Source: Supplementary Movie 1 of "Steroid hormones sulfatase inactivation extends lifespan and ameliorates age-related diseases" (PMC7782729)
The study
The authors work with the nematode C. elegans and ask what the steroid hormone sulfatase gene sul-2 does in ageing and in worm models of protein aggregation disease, using sul-2 mutants and a sulfatase inhibitor, STX64.

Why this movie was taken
It is the control recording for the thrashing (swimming) assay in a Parkinson's disease model. The worms carry human α-synuclein fused to YFP in their muscle cells (strain NL5901, named in the text for this model) and have normal sul-2 ("wild type background"); they are at day 7. A companion movie shows the same model with the sul-2(gk187) mutation. In the assay, worms kept at 20 °C are put in a drop of M9 buffer, given 30 s to settle, and body bends are counted for 1 min; a bend is counted when the head crosses the long axis of the body. The view is a single greyscale panel of several worms in one drop; no fluorescence channel is shown. Frame interval and scale are not given.

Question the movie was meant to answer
How do α-synuclein worms with normal sul-2 move in liquid at day 7, as a baseline for comparison with the mutant?

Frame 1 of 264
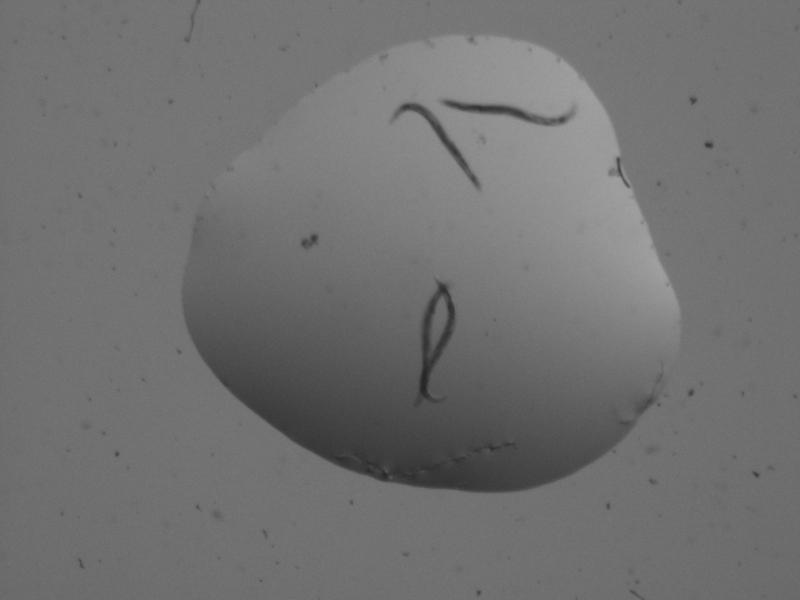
Each worm in the drop is a swimming machine built from body-wall muscle, arranged in dorsal and ventral bands along its length. Cholinergic motor neurons contract one side while GABAergic neurons relax the other, and alternating this pattern bends the body back and forth against an elastic cuticle. In other work, healthy young adults in liquid make broad C-shaped bends at roughly two cycles per second. Here the muscle cells also carry human α-synuclein-YFP, which forms inclusions as worms age, so the thrashing rate reads out how well aged, protein-burdened muscle and its motor circuit still work. With sul-2 intact, these day 7 animals set the baseline. Inclusions cannot be seen in this transmitted-light view.

The adults hold postures consistent with active bending, but one frame cannot give a rate. One of the upper two worms is sharply hooked near one end while the rest of its body is nearly straight; its neighbour makes a shallow S with a curled tip. Curvature is therefore unevenly distributed along both bodies, which could be a moment within a stroke or weak propagation of the bend. The closed loop below is probably two worms crossing near both ends, since separate tips protrude at each crossing, making four adults.

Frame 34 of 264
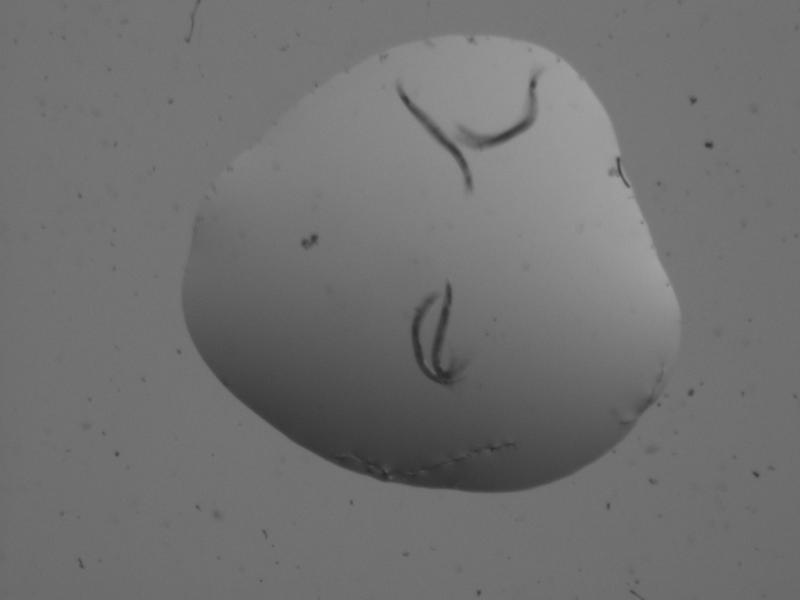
All four adults are actively thrashing, but not equally. The upper-left worm first hooks at its upper end; that bend spreads through mid-body, then persists near the other end as the upper end swings to the opposite side. The bend therefore travels along the body, as expected if motor neurons recruit dorsal and ventral muscle in sequence, so its earlier hook was a moment within a stroke, not failed propagation. The upper end is probably the head. Both upper worms return to similar postures after about 22 frames, suggesting similar cycle lengths, though faster bends could be missed and no rate follows without a frame interval.

The lower pair align and separate again, confirming two worms. One swings freely; its neighbour largely keeps a shallow S with a hooked end until that hook tightens late. This could reflect uneven muscle or motor decline, contact between worms, or a pause. None travels far: the bending produces little net progress.

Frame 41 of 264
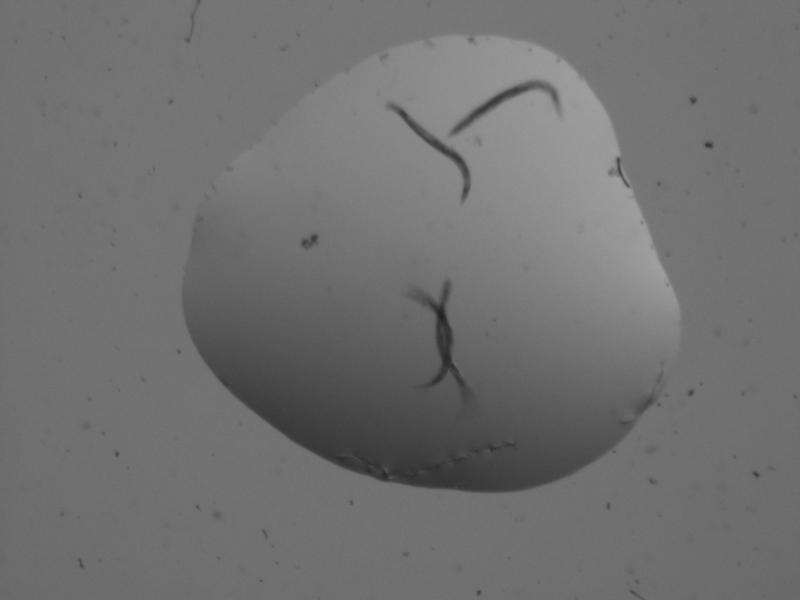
Two of the four worms now reverse their body bend within about seven frames, so dorsal and ventral muscle are still trading contraction promptly at day 7. In the upper-right worm, the outer end curls over first, while the other half keeps its old curvature; that half then straightens, leaving a hook at the leading end. This order suggests a bend starting at the head and passing tailward, so the outer end is probably the head. The same bend was last released near frame 17 and is released again near frame 35, so these quick flips sit within a cycle of roughly 20 frames, much of it spent bent. The freely swinging lower worm flips from one C-shape to the opposite one, crossing its neighbour.

The other two move less. The upper-left worm makes only a shallow stroke: its upper end swings to the opposite side and is straight again by frame 41, about 21 frames after its previous return, while its far end curls more tightly. The previously sluggish lower worm opens its hook, arguing against a sustained pause, but its upper end barely moves. Uneven muscle decline could explain this, as could contact; α-synuclein's contribution cannot be separated here.

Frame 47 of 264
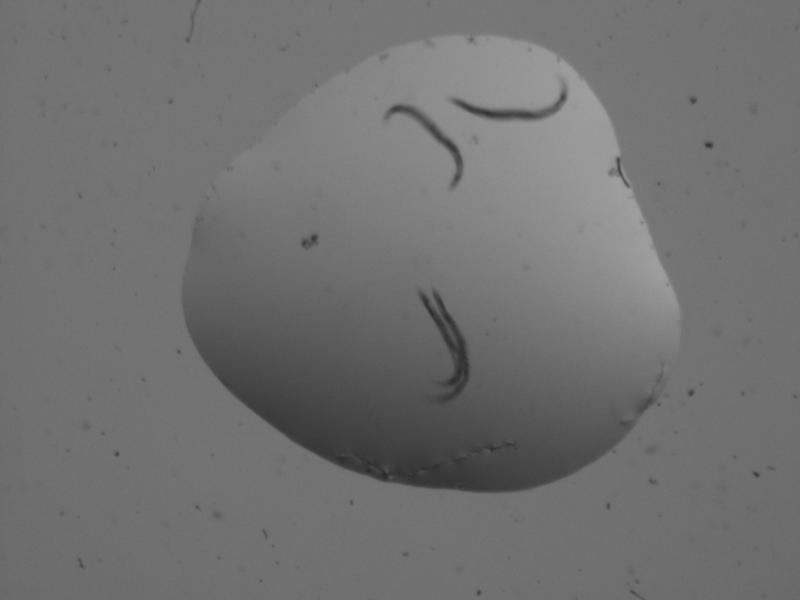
The upper-right worm drives a second prompt reversal, showing that its motor circuit can alternate dorsal and ventral contraction on successive strokes. Its outer end unfurls first, the body then flattens, and the opposite bend forms in only six frames, ending as a shallow U with that end hooked. This order strengthens the case that the outer end is the head. A hook on this side last began to form near frame 21 and does so again near frame 45, giving a full cycle of about 24 frames in which the switches themselves take only a few.

The upper-left worm is slower: its probable head curls to the opposite side while the rear bend persists, leaving an S. Its muscle can still carry opposite bends along the body, so this is probably an unfinished stroke.

The lower pair uncross and align in similar J-shapes. Close swimmers can synchronise through contact in other work, but this single alignment could be chance, and overlap obscures which worm moved more.

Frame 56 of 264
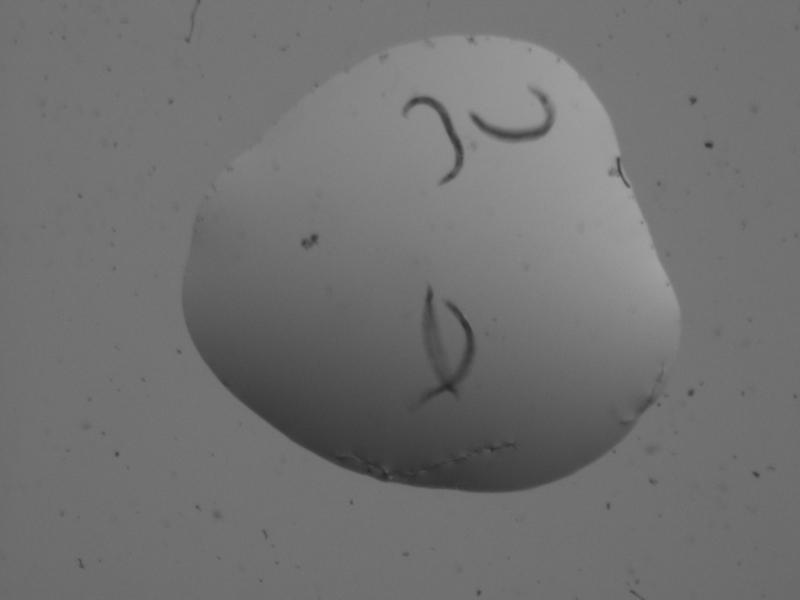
The four worms now bend out of step, each circuit timing its own switch between dorsal and ventral muscle. The lower pair first deepen their matching bends together. One then straightens within about four frames and begins the opposite C, its mid-body blurred by speed, while the other holds its bend. This weakens the contact-synchronisation idea: touching did not keep them coupled.

The upper-right worm builds its existing bend from a shallow to a tighter U, and its probable head only starts to uncurl at the end. It built the same U similarly slowly before its earlier releases, so this slow phase looks like part of its stroke, not a pause; in other work, worms also bend more slowly than they straighten (PMC8560089).

The upper-left worm tightens both bends of its S without switching. Its front has now stayed on one side longer than in its earlier strokes, so calling it an unfinished stroke looks doubtful; it may be pausing. Contraction is thus preserved, but this worm's rhythm is slowing, perhaps through ageing motor circuits or muscle. α-Synuclein's share cannot be judged here.

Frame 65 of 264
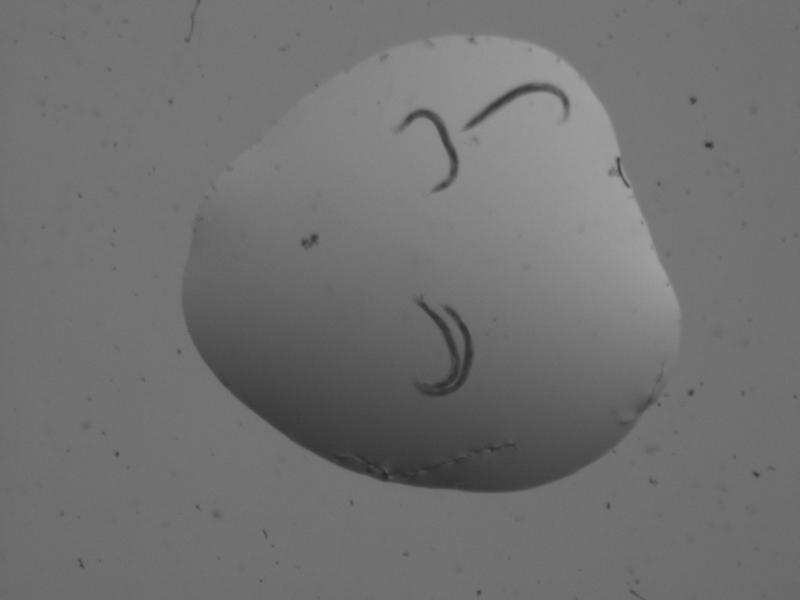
The upper-right worm completes its stroke with a full reversal, so its motor circuit reliably follows the slowly built U with a fast release. Its outer end unfurls first, the mid-body then flips, and the far end straightens last, again fitting a head-to-tail wave. It now repeats its frame 41 posture about 24 frames later, so its rhythm has stayed steady so far.

The active lower worm completes its opposite C, keeps it for only a few frames, then swings back beside its neighbour, which stays bent the same way throughout. Their renewed alignment therefore reflects one worm returning, not joint timing.

The upper-left worm keeps its S until its probable head begins to open, supporting a pause. Delayed switching between dorsal and ventral drive probably lowers its bend count here, but weak or stiff muscle could also prolong the hold.

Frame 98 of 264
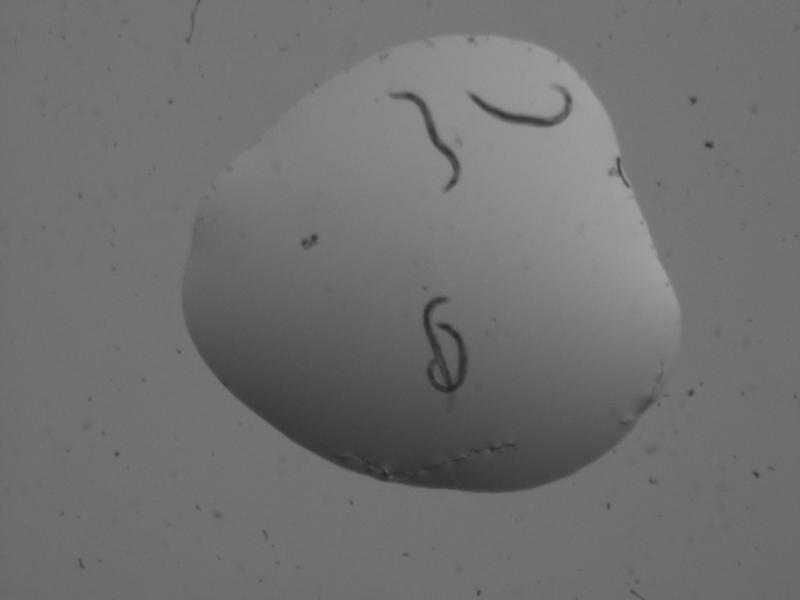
The upper-right worm keeps a steady thrashing rhythm: its motor circuit repeats straight-through-to-U reversals about 22 frames apart, with near-matching postures at frames 76 and 98. The outer end turns first each time, and the body flips fast but lingers in the U. The bending stays strongest in the front half, and the rear follows only weakly.

The upper-left worm is slower. Its probable head swings across and back once over the whole interval, and the resulting bend reaches mid-body, while the rear keeps its old curve. The front half thus still alternates dorsal and ventral contraction, but the rear fails to reverse, perhaps through weak posterior drive, weaker muscle or stiffness.

In the lower pair, one worm flips and returns in roughly 16 frames, then hooks its upper end inward. Its neighbour stays in a C throughout, curling its lower end tighter late on. The baseline therefore spans brisk to sluggish animals, despite their shared genotype and age.

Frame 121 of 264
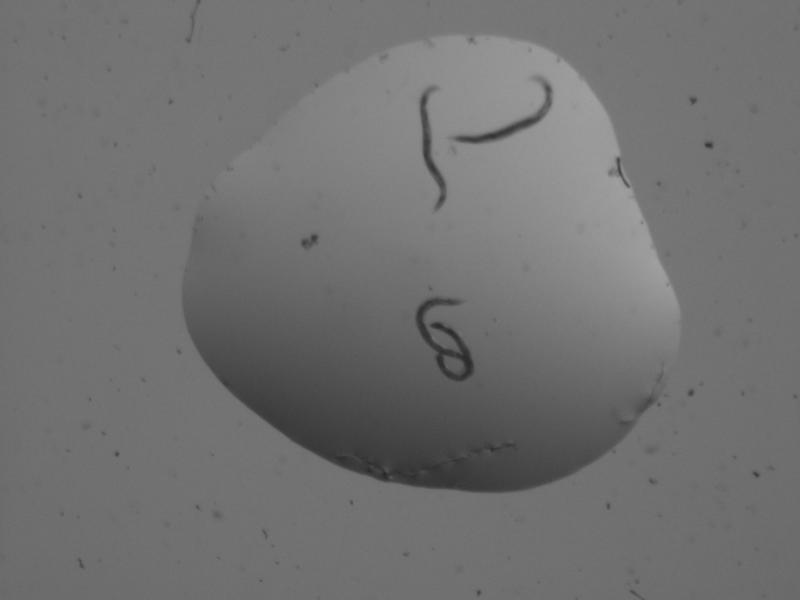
The upper-right worm completes another full thrashing cycle in about 23 frames, so its motor circuit is holding the rhythm seen before. Its deep U gives way to an opposite arch by frame 113, then the hook returns on the original side by frame 121. The outer end again leads and the rear follows. The arch is shallower and briefer than the U, so dorsal and ventral strokes are unequal, perhaps from biased neural drive or uneven muscle strength.

The upper-left worm's probable head opens, apparently curls back to the same side, and only then crosses over. Such an aborted swing would add no counted bend. Its rear curve persists but shallows at the end, so the rear is not rigidly locked.

The lower pair stay entwined, flexing and shifting without a clear reversal. The formerly active one has apparently stopped thrashing, so my brisk-to-sluggish contrast may partly reflect passing states. Pausing, fatigue or obstruction by its neighbour could explain this; overlap prevents choosing.

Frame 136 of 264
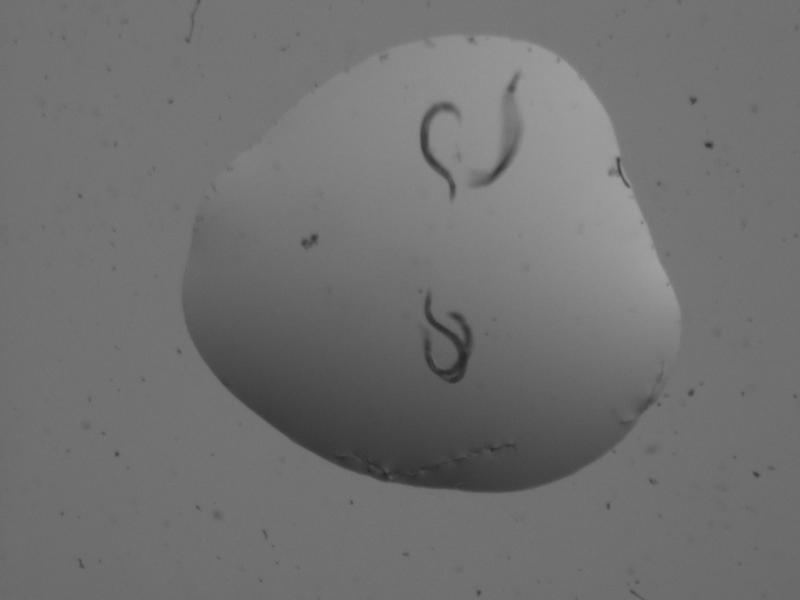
The upper-right worm again builds its bend slowly, then releases it quickly. Its hook spreads into a deep U over about ten frames, then the outer end unfurls and the mid-body whips straight within about five, while the rear is still curved. Dorsal-ventral switching is therefore still brisk, and most of this stroke is spent building and holding the bend. This release comes about 28 frames after the last one, so its cycle is lengthening.

The upper-left worm passes its front bend slowly tailward: the bend expands into a broad C, and the old opposite curve weakens and is confined nearer the rear tip. Yet the rear still does not reverse, so the wave fades before reaching it. Its probable head opens slightly and curls back to the same side, another aborted swing, perhaps reflecting unsteady head motor drive.

The lower pair are active again. One upper end swings from sideways to upright, and the tight lower loop opens into a U late on. The earlier stall was thus probably a pause or temporary entanglement, not lasting paralysis, though overlap obscures which worm opened the loop.

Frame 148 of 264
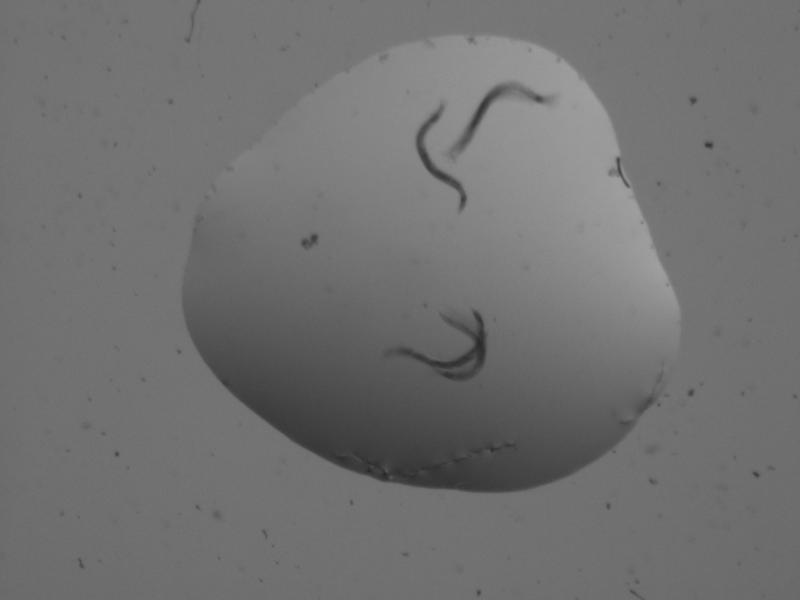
The upper-right worm completes the opposite stroke. Its outer end curls over first, building an arch in the front half, while the rear only straightens. It holds this cane-like posture from about frame 142 to 146, then the outer end swings out to start the return. The front half now bends about as far in the arch as in the U, but the arch still hardly reaches the rear. The original-side hook of frame 121 has not returned after 27 frames, so this cycle is longer than the earlier 22–24; this could be fatigue or ordinary variation in the motor rhythm.

The upper-left worm's probable head opens steadily without curling back, leaving its main bend at mid-body. The opposite curve near the rear tip deepens again rather than giving way, so this slow front wave fails to reverse the rear.

The lower pair's free ends move oppositely: one sweeps outward, fastest after frame 144, while another folds toward the shared side. Both worms are probably active and out of step, though overlap hides which ends belong together.

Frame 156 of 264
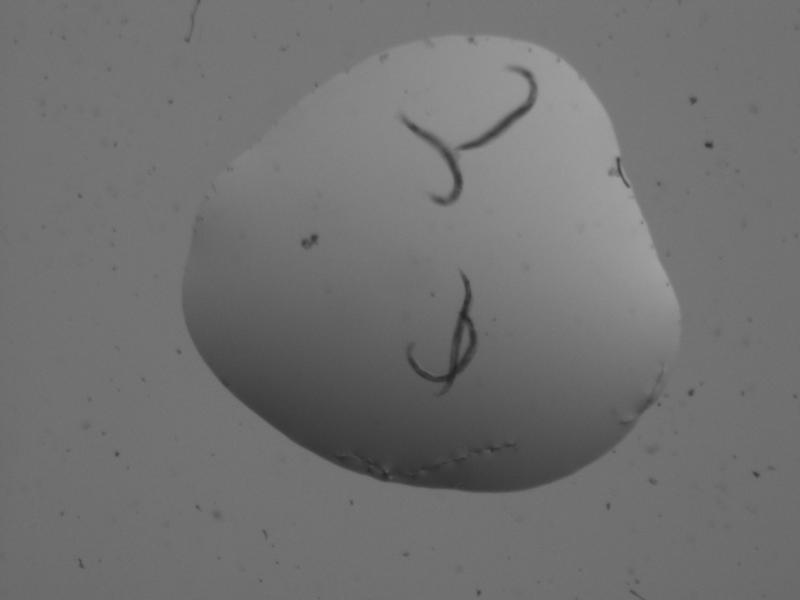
The upper-right worm brings back its original-side hook, about 35 frames after frame 121, so its motor circuit still completes full cycles but more slowly than the earlier 22–24 frames. The outer end swings over and curls first while the rear stays nearly straight, consistent with a head-led wave.

The upper-left worm makes its clearest reversal yet, but its bend now travels the opposite way. The lower end curls first, the old mid-body bend shifts toward the upper end, and that end flips across between frames 153 and 155. Every earlier bend in this worm started at the upper end, so this is probably a switch to backward swimming, which wild-type worms also do briefly (PMC4102393) and which A-type rather than B-type motor neurons drive in other work (PMC7986531). Its neighbour's nearby end may have prompted it. The head itself is not resolved, so this rests on wave direction alone.

The lower pair briefly align around frame 151, then one straightens while the other tightens its curve and its free end curls up. Their muscles still contract independently despite repeated contact.

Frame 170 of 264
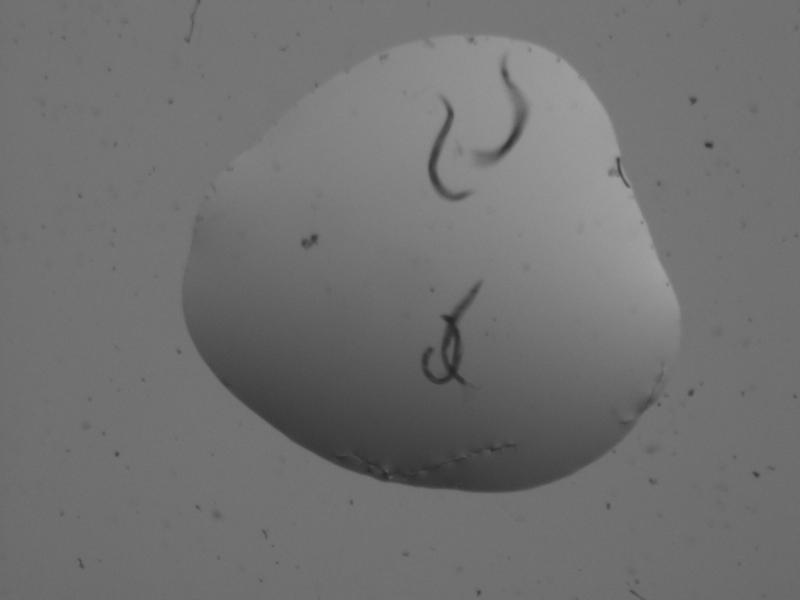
The upper-left worm now drives another full dorsal-ventral reversal, again led by its lower end. Its old bend first spreads into a broad C, then the lower end unfurls, swings down and curls to the opposite side by frame 170, with the upper end still carrying a remnant of the old curve. Two consecutive waves in this direction, after waves from the upper end until about frame 150, fit continued backward swimming best. The wave now crosses the whole body, including the rear that had stayed bent one way for some 110 frames. That muscle can therefore still reverse, so its earlier failure looks more like weak forward drive than fixed muscle weakness.

The upper-right worm slowly deepens its hook into a U, then whips out of it between frames 168 and 170. The comparable release was near frame 136, supporting the longer cycle of about 35 frames.

The lower pair align around frame 161, then one apparently flips to the opposite C within about nine frames while the other tightens its hooked lower end, so contact still does not lock their rhythms.

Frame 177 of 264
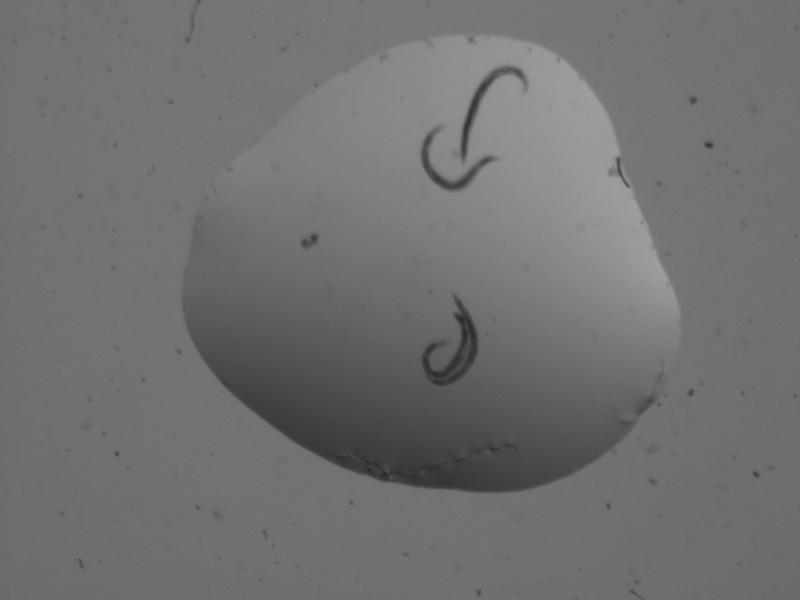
The upper-right worm completes its release into the opposite stroke: its outer end curls over first, the mid-body sweeps through by about frame 175, and the far half ends up straight. This restores the cane-like posture of about frame 142, again fitting a head-led wave and a cycle near 35 frames.

The upper-left worm passes its new bend from the lower end upward. The C deepens, the last of the old curve at the upper end disappears, and that end curls inward while the lower tip starts to turn the opposite way. The motor circuit therefore still appears to be in its backward-swimming state, starting a third stroke from the probable tail. However, its neighbour's far end sweeps close to that tip, so contact or flow may have helped turn it.

In the lower pair, the worm that had flipped snaps back within about five frames, realigning about 16 frames after frame 161. This matches its earlier flip-and-return time, so its brisk rhythm has probably resumed, while its neighbour stays bent the same way.

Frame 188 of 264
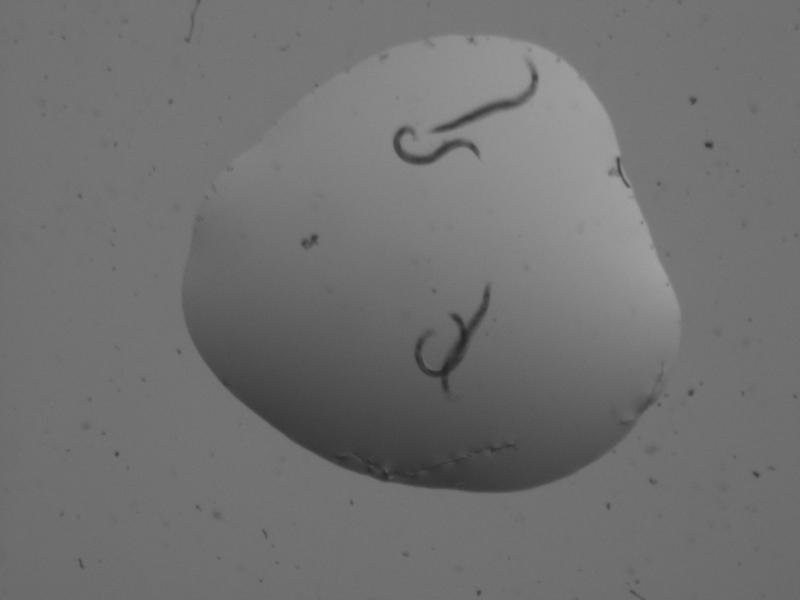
The upper-left worm starts a third bending wave from its lower end, so backward drive appears to have lasted since about frame 153. The lower tip turns further to the opposite side, and the old C is displaced toward the upper end, which curls tightly and leaves an S. Repetition makes a mere nudge from its neighbour less likely as the cause. The alternative, that the lower end is the head, fits poorly with the upper-led waves of the first 150 frames.

The upper-right worm holds its cane-like arch until about frame 181; its outer end then opens and crosses to the original-side hook by frame 186, with the rear nearly straight. The hook returns roughly 30 frames after frame 156, so its slower rhythm continues, with most time spent holding rather than switching.

In the lower pair, one worm whips from the shared C to nearly straight between frames 183 and 186, while its neighbour stays bent the same way. Frame 184 superimposes two postures, limiting timing precision. Proximity again fails to impose a common rhythm.

